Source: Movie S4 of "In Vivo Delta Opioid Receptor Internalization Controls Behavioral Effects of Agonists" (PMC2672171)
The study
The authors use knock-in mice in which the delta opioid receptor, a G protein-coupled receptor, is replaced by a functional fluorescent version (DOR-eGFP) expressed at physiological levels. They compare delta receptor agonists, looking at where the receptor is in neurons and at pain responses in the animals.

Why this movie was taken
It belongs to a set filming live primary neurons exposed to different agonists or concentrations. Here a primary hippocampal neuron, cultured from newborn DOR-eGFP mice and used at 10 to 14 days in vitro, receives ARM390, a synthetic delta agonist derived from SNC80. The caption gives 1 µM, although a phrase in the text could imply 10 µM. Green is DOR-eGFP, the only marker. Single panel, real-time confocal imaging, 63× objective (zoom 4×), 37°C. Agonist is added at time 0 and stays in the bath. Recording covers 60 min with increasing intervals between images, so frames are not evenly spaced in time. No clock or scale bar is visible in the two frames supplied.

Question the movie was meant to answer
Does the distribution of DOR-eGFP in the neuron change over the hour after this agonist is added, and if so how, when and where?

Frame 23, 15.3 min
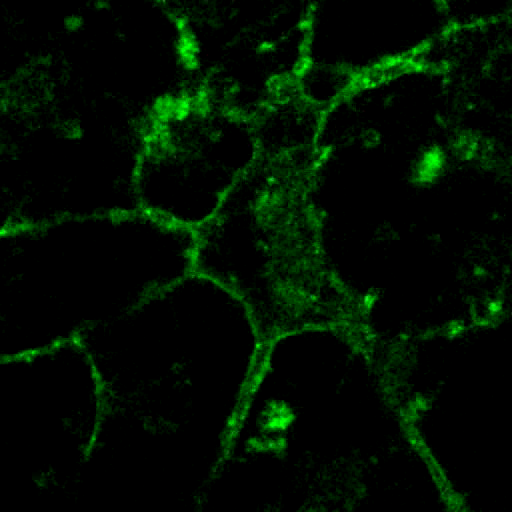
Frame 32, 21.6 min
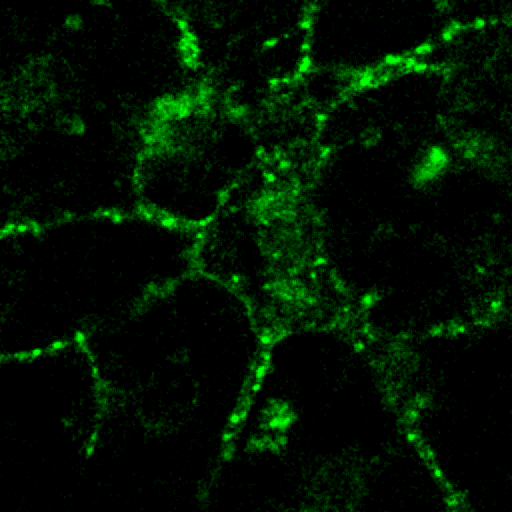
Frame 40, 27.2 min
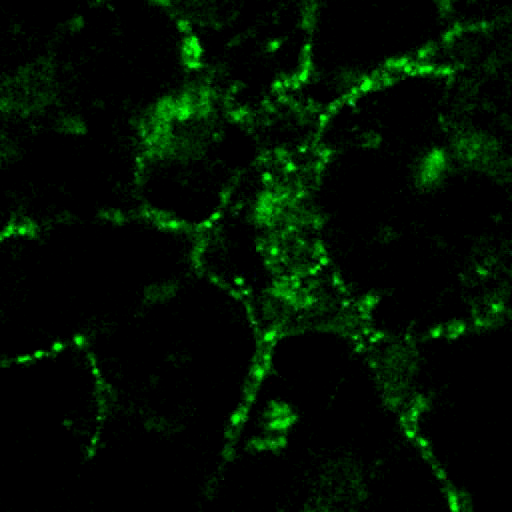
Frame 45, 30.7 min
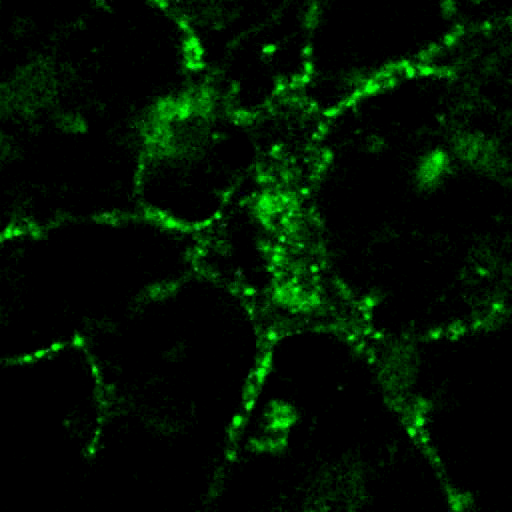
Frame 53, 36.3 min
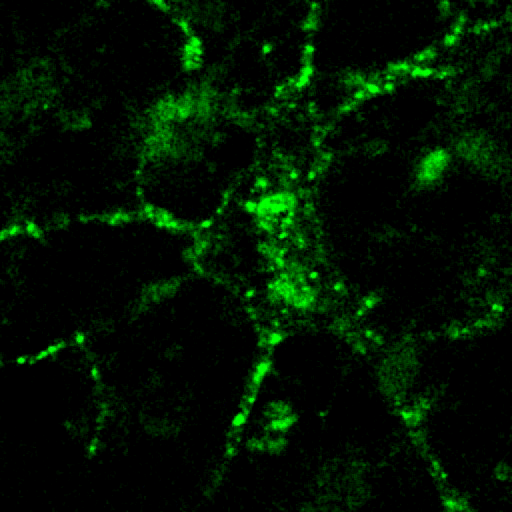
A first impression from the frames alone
ARM390, often classed as a weak internalizer, is followed by large-scale DOR-eGFP redistribution after a quiet lag. Frames show an almost unchanged smooth outline to about 13 min. Dendritic beading and somatic puncta then spread over roughly 5-6 nominal minutes, and juxtanuclear bodies grow to the end. ARM390 is generally described as recruiting arrestin and internalizing DOR poorly, so a full clustering and perinuclear sequence suggests that the low-internalizing label depends on dose and cell type (inference). The switch-like onset after a flat period looks more like crossing a threshold than slow uptake from time 0. Uneven sampling means the true lag is unknown.

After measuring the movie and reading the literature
Higher-dose ARM390 gathers opioid receptors inside neurons
In the one neuron filmed at 1 µM, a drug usually described as leaving delta opioid receptors on the surface is followed by receptor spots along the dendrites and build-up in the cell body, as the paper itself reports, and the apparent long quiet wait is probably mostly a product of uneven filming intervals.

What could not be tested comes first: there is no vehicle film, surface assay, inhibitor, clock or interval list, and one cell per condition. Cause, endocytosis itself and the true lag are therefore inferred.

Delta opioid receptors normally outline a neuron's surface, and some agonists make the cell swallow them. ARM390 is known for doing this poorly. The first reader saw a full redistribution in Movie S4 and read its quiet start as a threshold.

The redistribution is there in 1 of 1 neuron at 1 µM. Dendrites bead, puncta appear in the soma, and two juxtanuclear bodies grow. Bead contrast rises in 4 of 4 dendrite regions, from 1.3-fold to 3.3-fold by frames 60-70; juxtanuclear intensity rises about 3-fold while nearby debris dims. Some measurements disagree: the soma-border region gained no bead contrast and lost no intensity, right debris brightened for a while, and a brightness step falls near frame 20. That step cannot explain beads growing for tens of frames, but loss of surface label is not measured.

At 100 nM, ARM390 gave no clusters in 1 of 1 neuron. Met-enkephalin and SNC80 clustered the receptor in 2 of 2 by eye, although my metric detects only the first firmly. Met-enkephalin, a strong internalizer, also opens quietly (midpoint frame 21.3, against 26.5 for ARM390), so a quiet opening is not special to ARM390.

The lag in minutes is probably mostly a sampling effect. Intervals increase, and the paper's 5-minute pictures match about frame 27 of S1 and about frames 34-38 of S2 by eye, where an even clock gives about 18 and 23-26 minutes. The anchors disagree with each other. If they applied to S4, its midpoint would be about 3.5-5 minutes, somewhat short of the published 5.8 ± 0.3; the S1 and S2 midpoints do not fit Table 1 closely either. The correction is thus in the right direction but rough. A switch is not supported, and the signal creeps up before onset, but a short real delay or slow mixing is not excluded.

That the low-internalizing label depends on dose is the paper's own result: the S4 legend and Table 1 report internalization at 1 µM and none at 100 nM, while the text's '100-times higher' is inconsistent with them. Cell-type dependence was not tested here; Table 1 shows hippocampal and striatal neurons behaving alike. The finding is real but already reported, and its novel part, the threshold-like lag, is unsupported.

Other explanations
1. True threshold or switch: about 0.05. For: sigmoid onset. Against: Met-enkephalin (1 cell) shows a similar early shape, time steps are uneven, signal creeps up before onset. Not excluded.
2. Phototoxic beading: about 0.04. Against: 1 of 1 S3 cell, imaged for 69 frames, shows no clusters. No vehicle film; cannot be run.
3. Focus or gain change near frame 20 producing the spots: about 0.03. For: brightness step and a transient rise in right debris. Against: beads keep growing for tens of frames while lower debris contrast changes about 15%.
4. Slow mixing or late drug arrival adding to the lag: about 0.2 as a contributor; cannot be tested.
5. Surface clustering without endocytosis: about 0.05 for the whole sequence; possible for early beads. For: border region did not lose intensity. Against: soma interior brightens 2-3 fold.

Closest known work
PMC2672171 (opened; source paper): nearest. Same movie, same result, same dose contrast, and a half-time. Left as new: only the regional numbers for one cell and the time-axis check, neither a new biological finding.
PMC7583997 (opened, passages): DOR-eGFP internalization in primary hippocampal neurons at 15-60 min with CYM51010; same receptor and cell type, different drug; ARM390 not found in the passages returned.
PMC1480460 (methods source recalled from memory): could not be opened, so intervals were not checked.
PMC9428791 and PMC4131480 (not opened; search abstracts only): arrestin use by delta agonists.

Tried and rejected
Peak counting was dominated by noise and compression rhythm and failed even on S1, where puncta are obvious. High-frequency contrast rose in S1 and S4 and fell in S3, but barely changed in S2. The 'clump' metric missed visible puncta. Spot skewness works on S1 and S4, is weak on S2 because of focus change and drift, and its S3 fit is a fall, not clustering. The first ROI set was misplaced by the label strip of the sheets and replaced by the overlay-checked set in a check. Contrast ratio falls in the juxtanuclear bodies as they fill, so mean intensity was used there.

